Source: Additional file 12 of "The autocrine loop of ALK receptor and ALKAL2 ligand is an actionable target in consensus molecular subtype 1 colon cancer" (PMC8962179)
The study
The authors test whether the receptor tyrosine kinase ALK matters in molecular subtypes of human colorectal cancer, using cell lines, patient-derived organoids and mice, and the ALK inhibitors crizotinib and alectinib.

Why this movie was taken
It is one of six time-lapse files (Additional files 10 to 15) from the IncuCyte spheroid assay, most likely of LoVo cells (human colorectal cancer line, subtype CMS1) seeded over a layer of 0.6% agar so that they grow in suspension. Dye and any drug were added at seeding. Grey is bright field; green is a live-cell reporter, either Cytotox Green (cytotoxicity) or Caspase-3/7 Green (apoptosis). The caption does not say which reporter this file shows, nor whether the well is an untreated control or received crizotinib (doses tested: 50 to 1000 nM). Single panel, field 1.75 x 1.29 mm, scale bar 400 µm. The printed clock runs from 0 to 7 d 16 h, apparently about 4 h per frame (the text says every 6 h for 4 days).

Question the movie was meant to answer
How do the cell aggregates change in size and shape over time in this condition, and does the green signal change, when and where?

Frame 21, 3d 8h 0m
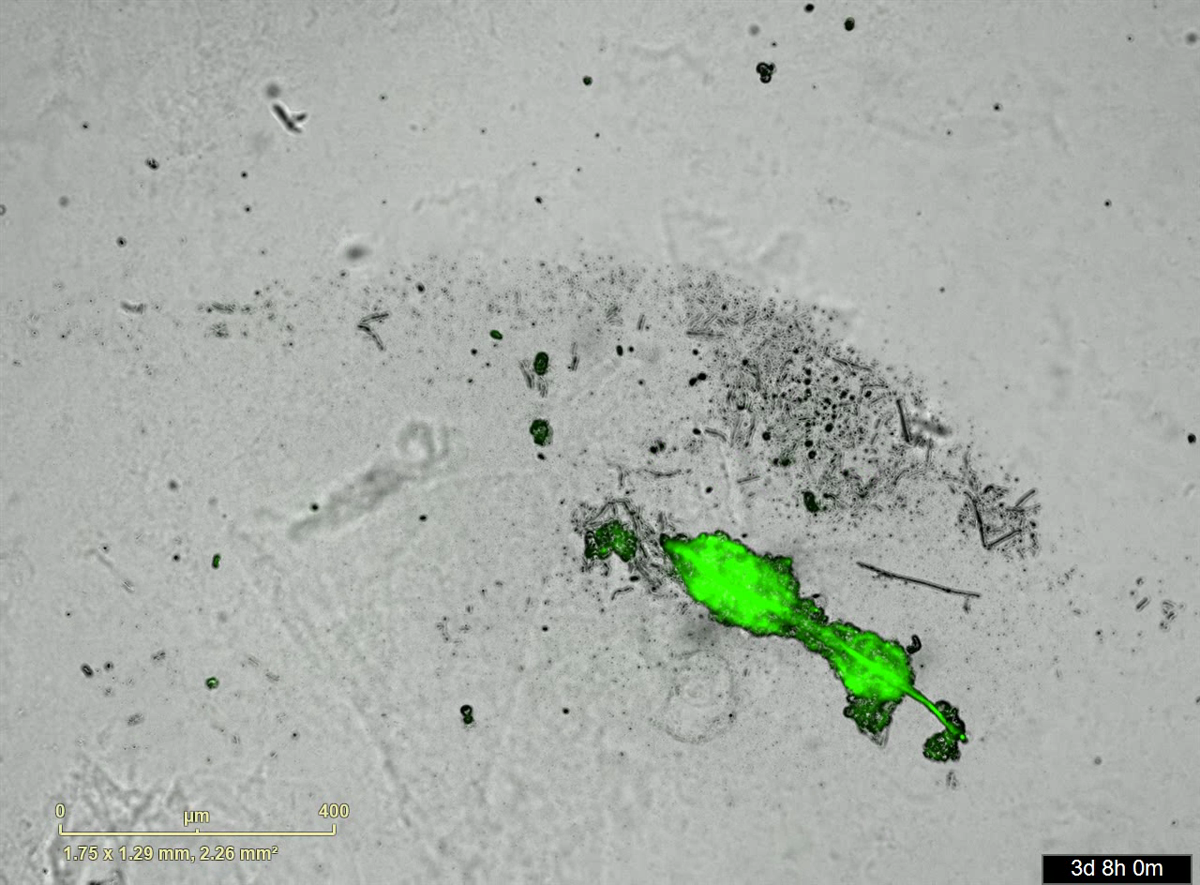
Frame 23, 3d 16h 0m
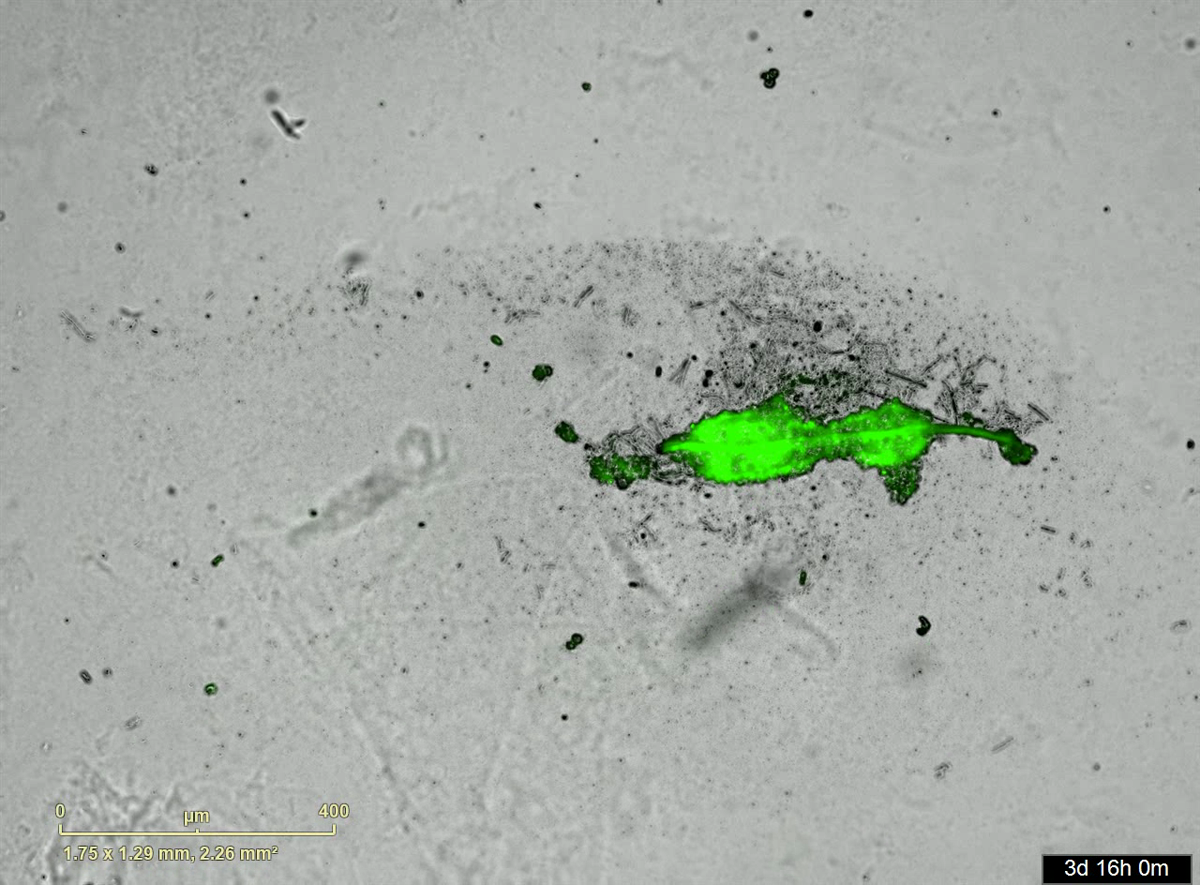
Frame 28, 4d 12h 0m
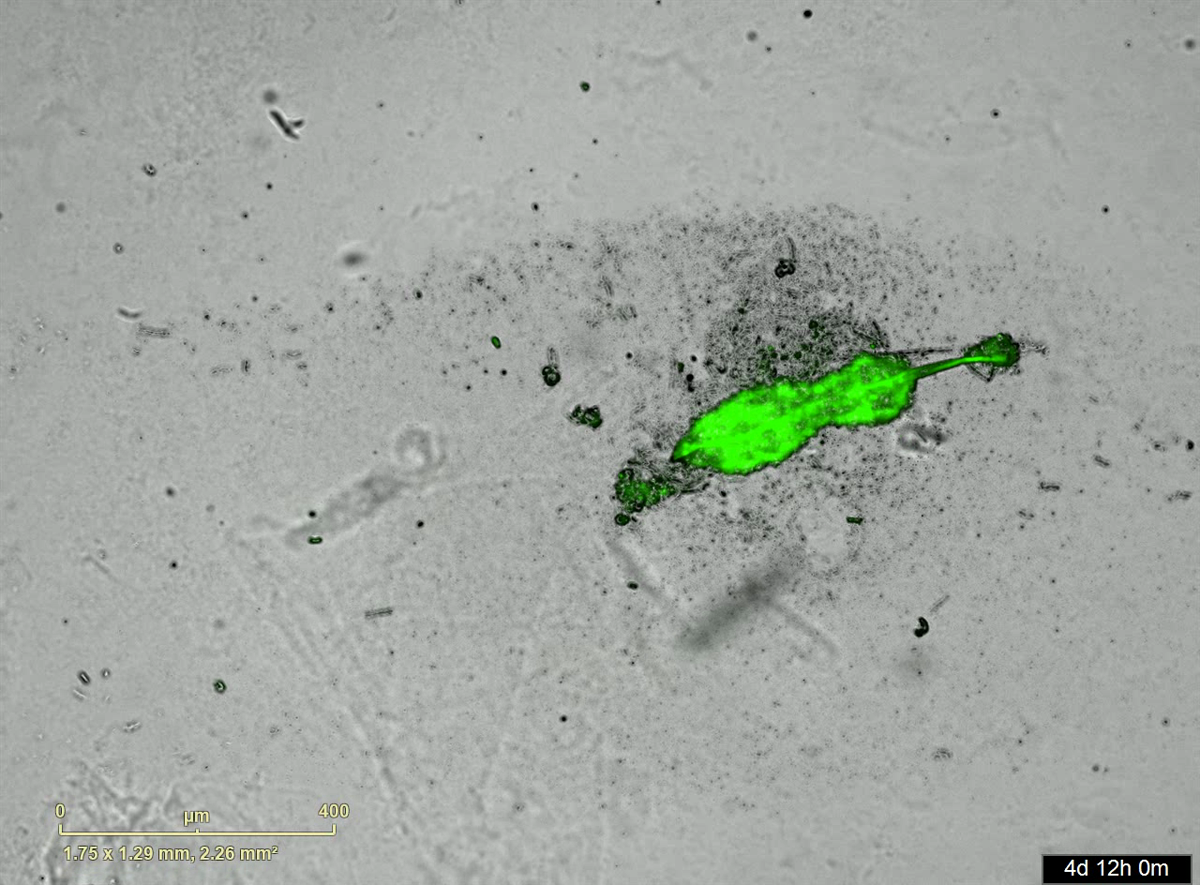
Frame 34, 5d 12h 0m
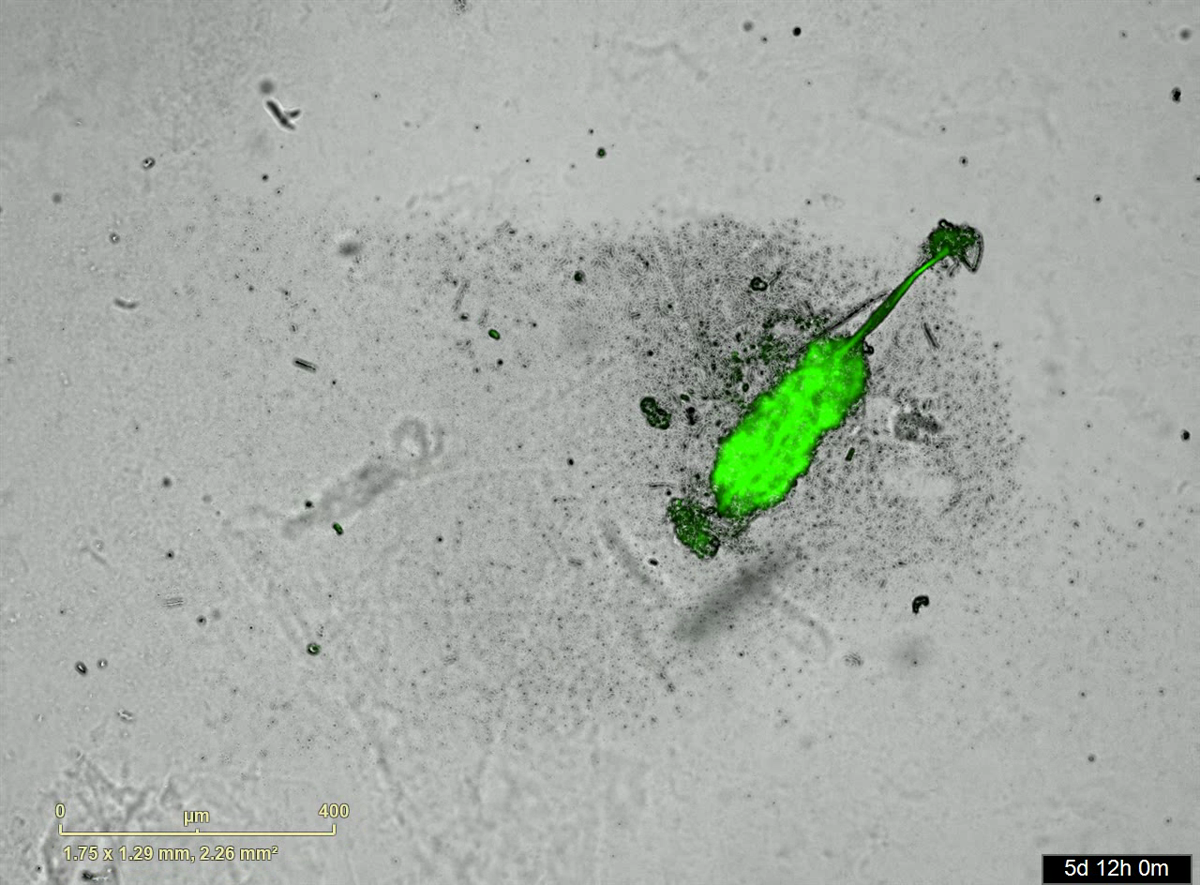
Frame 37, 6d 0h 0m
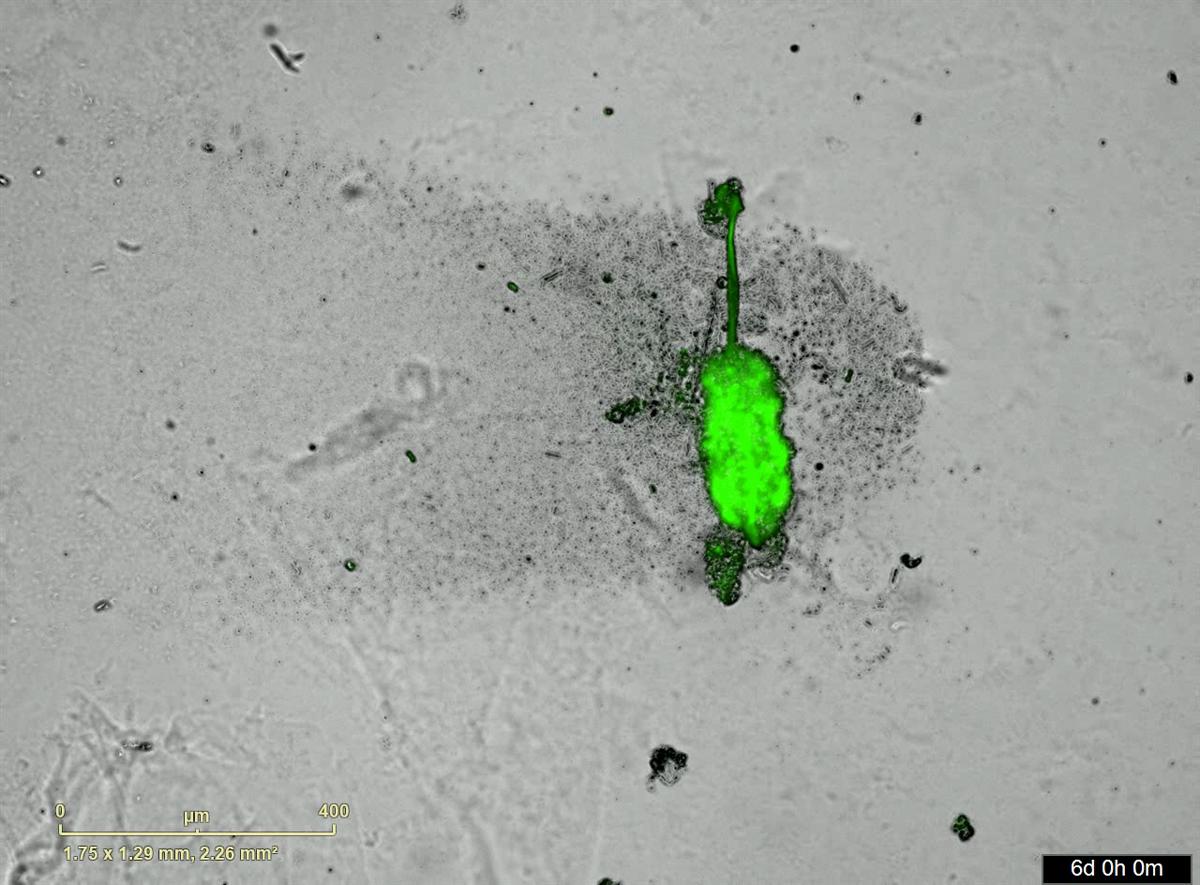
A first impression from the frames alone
Tissue that is near-saturated with a death reporter keeps rounding and absorbing neighbours for more than four days. Frames: from about 3d 8h both beads are labelled almost edge to edge, yet afterwards the waist fills, the beads merge, the outline smooths, fibre is bared and attached clusters flatten into the mass. Knowledge: sustained surface-minimising rounding normally needs living cells with cortical tension and junctions, which fully executed apoptosis or membrane rupture should abolish. Inference: either most labelled cells are not dead (sublethal caspase activity, dye build-up or stacked thickness), or a minority of living cells, perhaps a dim surface layer, does the mechanical work, or apoptotic contraction and dead-cell loss shrink the body passively. The notes treat death signal and compaction side by side without facing this conflict.

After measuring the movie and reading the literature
Brightly death-stained tumour clump keeps rounding up
A colon cancer cell clump that looks almost fully lit by a death dye keeps rounding for four more days; the display hides how many cells are really dead, and the paper's sections of other drug-treated clumps suggest that living, sticky cells remain, which this movie cannot prove.

What could not be tested comes first: without raw intensities, a live-cell marker, myosin inhibition or killed aggregates, the movie cannot say which cells are dead or what pulls the mass round.

The shape change is real in the one main body. From 3d 8h it shortens from 405 to 250 um and widens from 108 to 153 um, circularity doubles, and the waist fills by about 5d 12h at constant projected area. Absorption of neighbours is weak: end clusters remain distinct and the one at the fibre tip never joins.

Two of five other movies clearly repeat late rounding: two touching green spheres fuse in AF15 and a green clump rounds in AF14. AF11 does not: it was round already, and its later contact with a dimmer neighbour stays two-lobed. The green cores of both probable controls also round while growing, so rounding does not mark death-labelled wells.

Full green does not measure death here. About half to 60% of body pixels sit at the display ceiling, and the fibre inside is itself green. Thickness explains much of the contrast with dim small clusters but not all: with one threshold, the body is brighter per micrometre than all nine small-cluster measurements in frames 17-40, and about twice the probable control at 48 h. The label is therefore genuinely raised, which speaks against reading it as display alone.

The source paper points to survivors without joining the two findings. Its treated LoVo spheroids at 15 days are round, nucleated and E-cadherin-rich with a columnar outer layer, and treated cells still form small spheroids. But viability and colony growth are nearly abolished at 500 nM, the 67% live figure is for 48 h, and the sections come from other wells.

My best reading, at about 60%, is a mixed mass: dying cells hold the dye while enough adherent living cells compact it. A living skin over a mostly dead core remains possible, since a dark edge about one cell wide is present, though projection alone makes edges dim. Sublethal caspase activity is known in other cells but untestable here. Passive shrinkage is disfavoured by flat area and growing width, not excluded.

Rounding and coalescence of cancer aggregates over a week are known. In seven searches I found no paper joining late rounding to a death label; that conjunction is what is left as new, and its cause is untested. The practical lesson is caution: a clipped death reporter does not show that a spheroid is dead.

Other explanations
Probabilities overlap.
Living outer layer around a mostly dead core: about 35%. For: dark edge about one cell wide; columnar layer in sections. Against: a thin edge is dim in any projection; sections show intact interior.
Sublethal caspase activity, labelled cells alive: about 20% as a contributor. For: HeLa cells survive caspase activation (PMC9942801). Against: dye unknown, no single-cell fate; it would not explain AF14 and AF15 if those are Cytotox.
Passive shrinkage by apoptotic contraction and cell loss: about 15%. For: growing granular cloud, possibly debris. Against: area flat, width up 42%. Thinning of a flattened body is not excluded.
Mechanical packing by medium motion or the fibre, or passive adhesion of dead cells: about 15%. For: the body turns, debris is swept. Against: masses in AF14 and AF15 round without an embedded fibre.
Segmentation or viewing-angle artefact: under 5%; the trend is smooth through 26 intervals of rotation.

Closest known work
PMC8962179 (source, opened): nearest. Same cells and drug; reports rising death signal and, separately, tighter E-cadherin-rich spheroids. Left as new: the two happening together in the same mass after day 4.
PMC8358442 (passages opened): ovarian cancer aggregates go from lumpy and coalescing to smooth and compact over 7 days without drug or death label; its mature spheroids stop coalescing, unlike AF15's rounded pair.
PMC9942801 (one abstract passage opened): HeLa cells can survive executioner-caspase activation; no tissue mechanics.
Abstract only: PMC10313691 (colorectal cells survive caspase activation), PMC7387529 (spheroid fusion beyond liquid drops), PMC6329783 (tensional skin at spheroid surface).

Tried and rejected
Thickness alone as the explanation: rejected for AF12 by; my first version used frame 47 only, the most favourable comparison in a check. Equal display in AF10 as proof of living labelled tissue: withdrawn. AF11 as a repeat: withdrawn. Whole-field dark-object masks at late times join the granular cloud and are not used for AF12 after frame 13. Loose green threshold includes fibre and end clusters. AF15 frame 47 and AF14 frame 43 masks join or drop a neighbour. Reporter identity: bright cells at time 0 in AF13-15 fit Cytotox and diffuse build-up in AF10-12 fits caspase-3/7, but Fig. 3C matches AF10 and its legend ties that culture to Cytotox; unsettled. The cloud of particles and rods is unidentified; debris or contamination is possible.

